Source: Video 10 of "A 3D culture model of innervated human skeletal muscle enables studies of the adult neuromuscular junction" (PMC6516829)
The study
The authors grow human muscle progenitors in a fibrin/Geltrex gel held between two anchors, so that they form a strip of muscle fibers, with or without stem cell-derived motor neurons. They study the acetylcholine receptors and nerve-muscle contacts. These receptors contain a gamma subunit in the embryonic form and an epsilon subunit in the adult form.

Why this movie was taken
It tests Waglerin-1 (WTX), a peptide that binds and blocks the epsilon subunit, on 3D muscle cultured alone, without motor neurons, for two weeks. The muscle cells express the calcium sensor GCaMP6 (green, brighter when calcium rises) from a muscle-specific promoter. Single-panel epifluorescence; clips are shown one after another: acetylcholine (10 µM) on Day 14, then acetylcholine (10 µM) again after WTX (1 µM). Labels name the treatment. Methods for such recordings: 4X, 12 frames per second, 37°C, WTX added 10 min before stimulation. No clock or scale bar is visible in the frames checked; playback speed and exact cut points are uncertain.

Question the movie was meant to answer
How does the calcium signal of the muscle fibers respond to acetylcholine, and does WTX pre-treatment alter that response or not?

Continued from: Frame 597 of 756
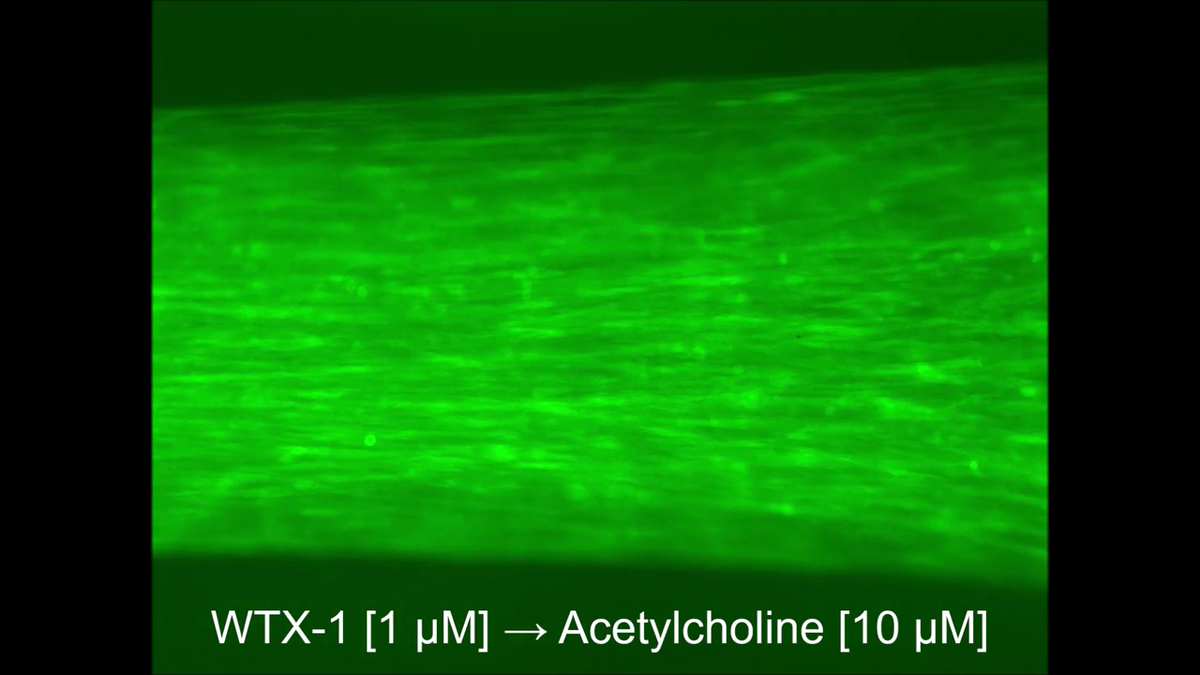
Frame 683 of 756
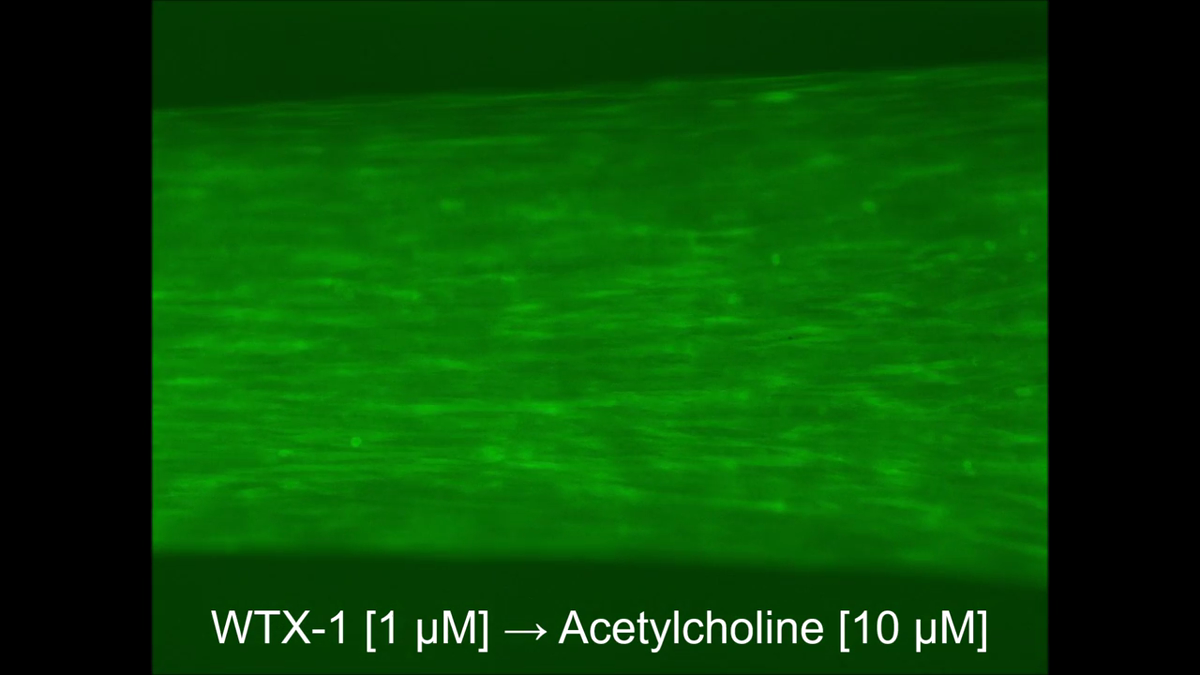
The fibers have now cleared most of the calcium released after WTX and are still relaxing. GCaMP6 dims along the whole strip, more slowly toward the end, and no fiber fires again. This tapering fits SERCA working on a shrinking cytosolic load once release has waned, although GCaMP6's nonlinear response also shapes the curve.

The round body near one margin moves about twice as far along the fiber axis as bodies toward the other end, and all the movement slows as calcium falls. The tissue between them therefore stretches, strengthening the case for re-lengthening over drift alone. That body also fades with its neighbors, so it was probably masked by their brightness earlier rather than clearing calcium slowly.

Counted from onset, the untreated fibers had reached a similar dim state at about this stage. Because this phase is below saturation, the match adds to the plateau evidence that WTX neither visibly shortens nor prolongs the response. Gamma-containing receptors remain the likely main carriers; action-potential amplification could still hide a small epsilon contribution.

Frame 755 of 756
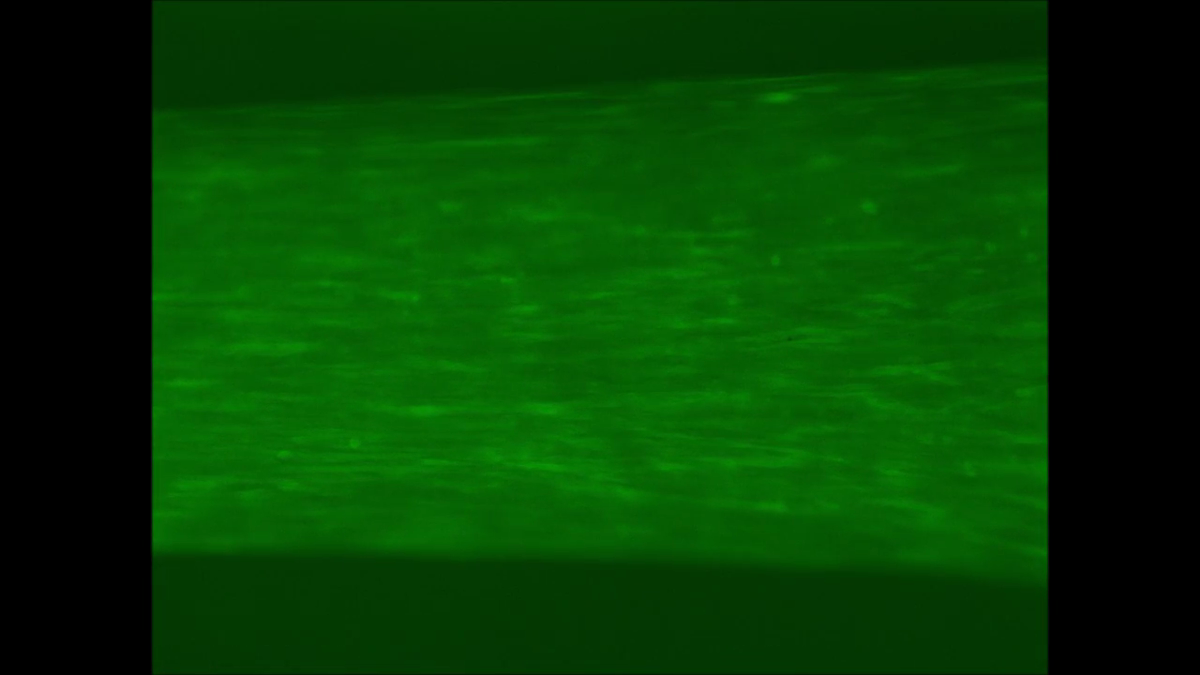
The fibers are finishing their recovery after WTX much as they did untreated: GCaMP6 fades slowly along the whole strip, no fiber fires again, and the embedded bodies almost hold their places. SERCA is probably still clearing calcium from fibers that are already nearly relaxed, although bleaching could add to so even a fade. About a fifth of the rise remains and individual fibers still stand out as streaks, so calcium is probably not fully back to rest when the recording ends.

Across both clips, acetylcholine drives a strong, tissue-wide and largely reversible calcium response with similar shortening, and WTX does not visibly prevent, weaken or shorten it. The simplest reading is that muscle grown without motor neurons relies mainly on embryonic, gamma-containing receptors at two weeks. Saturation and action-potential amplification could still hide a small epsilon share. This movie does not itself show that WTX was active. In the same study's recording of 3D muscle with motor neurons, far fewer fibers light up to glutamate after the same WTX dose, which supports an active toxin, although that response depends on nerve release and was recorded a day later than its control.

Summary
Human muscle fibers grown without motor neurons respond to bath-applied acetylcholine by raising cytosolic calcium, reported by GCaMP6. In skeletal muscle generally, receptor opening depolarizes the membrane and triggers release from the sarcoplasmic reticulum; SERCA then pumps calcium back. With no clock, frame numbers serve as times.

The untreated fibers rest until about frame 27, respond across the strip by frame 31, peak near frame 109 and are recovering by frame 135. They are clearly declining at frame 189 and dim by frames 285-319, with about a fifth of the rise left. Two sudden drops, at frames 303-305 and 317-319, are probably skipped stretches. The WTX clip begins by frame 379. These fibers rest through frame 423, respond by frame 429, approach display saturation by frame 433 and plateau near frame 475. They recover through frames 597-755, again with about a fifth of the rise left.

The fiber pattern overlays between clips after a shift of the field, so this is very probably the same strip, making it its own control. In both responses the tissue slides along the fiber axis and is compressed in view by about 2-2.5%, then re-lengthens. This shows contraction added to a shared displacement, part of which remains at the end of the WTX clip.

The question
Acetylcholine evokes a strong, tissue-wide, largely reversible calcium rise, and WTX pre-treatment does not visibly prevent, weaken or shorten it. The rise is at least as steep after WTX, more of the strip saturates, and the signal falls from 90% to 50% of its peak rise in about 80 frames in both clips. The movie answers this clearly for a large effect, but only partly for a small one. Frames 1, 31, 135 and 189 show the untreated response; frames 379, 429, 433 and 597 show its counterpart after WTX.

The simplest interpretation is that receptors insensitive to WTX, probably gamma-containing, carry most of the response. Saturation and action-potential amplification could hide an epsilon contribution. WTX also binds human epsilon receptors only with a dissociation constant near 0.7 µM (PMC8199771), so 1 µM may not block all of them. WTX activity is not demonstrated here, though the study's co-culture recording shows fewer fibers responding to glutamate after it. Only one strip is seen and playback is uncertain, so absence of epsilon receptors is not proven.

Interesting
1. Fibers across the strip respond nearly together, with no visible wave front. Acetylcholine sensitivity may be widespread among fibers, and perhaps along each one; action potentials could equally spread from a few patches. The synchrony is fairly certain, its cause is not. Local acetylcholine puffs with and without tetrodotoxin, plus labeled bungarotoxin, would separate these.

2. Calcium falls while the acetylcholine label remains, without visible refiring, and stays above the starting level at frame 319. Desensitization, sodium-channel inactivation or cholinesterase could end the drive, while slow clearance could leave a residue. The decline is certain, the mechanism is not. Carbachol, cholinesterase inhibition and membrane-voltage recording would help.

3. The margins dim before the interior in both clips; untreated, they peak some 30-40 frames earlier. Surface fibers may meet the drug and desensitize earlier, or simply be thinner or out of focus. The order is fairly certain, the cause is not. Confocal calcium imaging at several depths, using rapid perfusion and an unsaturated or ratiometric sensor, would test this.

